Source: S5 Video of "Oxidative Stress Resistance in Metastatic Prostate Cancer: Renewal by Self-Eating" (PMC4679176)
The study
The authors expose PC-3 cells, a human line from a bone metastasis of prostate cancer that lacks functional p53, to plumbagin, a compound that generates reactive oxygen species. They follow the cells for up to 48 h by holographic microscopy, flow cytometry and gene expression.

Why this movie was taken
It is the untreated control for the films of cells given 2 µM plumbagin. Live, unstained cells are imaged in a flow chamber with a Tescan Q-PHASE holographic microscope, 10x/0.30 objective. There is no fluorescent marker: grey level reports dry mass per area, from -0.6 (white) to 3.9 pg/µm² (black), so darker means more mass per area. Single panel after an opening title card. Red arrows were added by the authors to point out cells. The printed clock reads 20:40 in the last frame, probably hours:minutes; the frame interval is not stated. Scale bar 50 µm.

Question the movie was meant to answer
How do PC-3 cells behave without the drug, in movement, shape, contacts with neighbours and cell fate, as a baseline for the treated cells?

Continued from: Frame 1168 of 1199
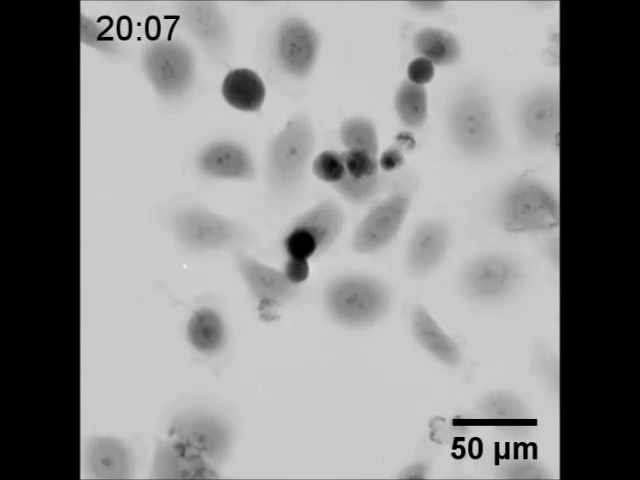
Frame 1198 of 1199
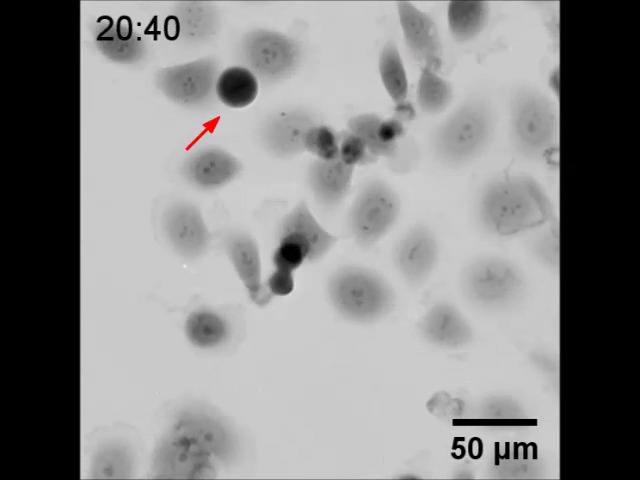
The large upper-left PC-3 cell has almost certainly entered mitosis. Its last pointed adhesion is gone by about 20:23, and at 20:40 its smooth sphere, roughly 23 µm across, holds a dense band straight across the middle, probably the metaphase plate seen edge-on. The film ends before cleavage.

The upper-right division is now complete in function too: the slower daughter stays spherical until 20:16, elongates by 20:23 and is flattened by 20:40, about an hour after cleavage.

In the central cluster, the oval cell slides off two round bodies and onto the old pitted remnant. Uncovered, the left body looks two-lobed and its neighbour lumpy, so their lobing was not only overlap. Blebbing is likely, but their death is unproven, since blebbing has already reversed in this culture. The lower compact pair briefly merges into one dark patch at 20:23 and then reappears as two, so they overlapped rather than fused.

The untreated baseline is therefore motile cells with transient contacts and repeated, mostly successful divisions, alongside blebbing that can reverse and occasional probable death.

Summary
Untreated PC-3 cells crawl by protruding thin lamellae and contracting the body behind, probably through actin and myosin. From 00:00 to about 09:00 they kept swapping shapes, directions and neighbours without a visible division. Several compacted into dense bodies and relaxed again, because contraction gathers mass without adding any. The first clear divisions came at about 09:15 and 09:37. At least nine more followed, mostly between 11:13 and 15:28, with another by 19:35. Each began with rounding and shedding of lamellae and ended in two daughters, most of which flattened again within minutes to about two hours. At 20:40 an upper-left sphere shows a dense midline band, probably a metaphase plate. From 10:44 two touching cells blebbed. The compact one regrew a lamella by 11:19. After they overlapped, one body crawled away and was an adherent spindle by 15:52, while the other became a pitted remnant beside a low-mass disc and probably died. Later, several small dense cells in the central cluster stayed round for hours; some were daughters, others older motile cells that had contracted. By the end many cells lay spread with visible nucleoli, still without forming a continuous sheet.

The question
The movie answers this partly. Without drug, PC-3 cells are motile, change shape readily and form only temporary contacts (frames 238 to 589). They mostly complete mitosis and re-adhere (673 to 976, 1168 and 1198). Movement, shape and contacts are clear qualitatively, although a 13 µm field shift and a 27-minute gap near frame 589 limit tracking there. Fate is less certain. Blebbing (715) was reversible in at least one cell (772 and 976), so it is not by itself a sign of death; one pitted remnant suggests death without added drug, but no caspase or membrane-integrity marker confirms it. Some cells in the crowded cluster (976 to 1198) cannot be traced with certainty. One field gives no reliable rates, and a drug effect requires comparison with the treated films.

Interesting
1. Divisions were absent for about nine hours, then clustered. The cells may have been recovering from plating or been partly synchronised; chance is possible with so few cells. Confidence is moderate for the pattern, low for the cause. Replicate fields, varied time after seeding and a FUCCI cell-cycle reporter would test it.

2. Sisters often re-adhered unequally, and at least two daughters of the central divisions stayed compact for about five hours, to the end. Tilted spindles could place one daughter off the substrate, while chromosome errors or death could explain lasting failure. Delay is clear; the causes are guesses. Two other compact cells there were not unspread daughters: one was a spiky motile cell that contracted around 16:00, the other probably the recovered blebbing cell. Three-dimensional imaging of H2B and tubulin, with a caspase reporter and lineage tracking, could separate these histories.

3. Strong contraction was often reversible. The cell below the centre formed a dense sphere at 05:28, relaxed, and rounded for mitosis only around 10:20, and a blebbing cell respread. Changing cortical tension or weak adhesion could cause both, and the blebbing could be an aborted death programme, since stressed neuronal cells can recover from marked blebbing (PMC10329692). The reversal is certain, the mechanism is not. Myosin inhibition, varied fibronectin coating, a caspase reporter and integrated dry mass per cell would test it.

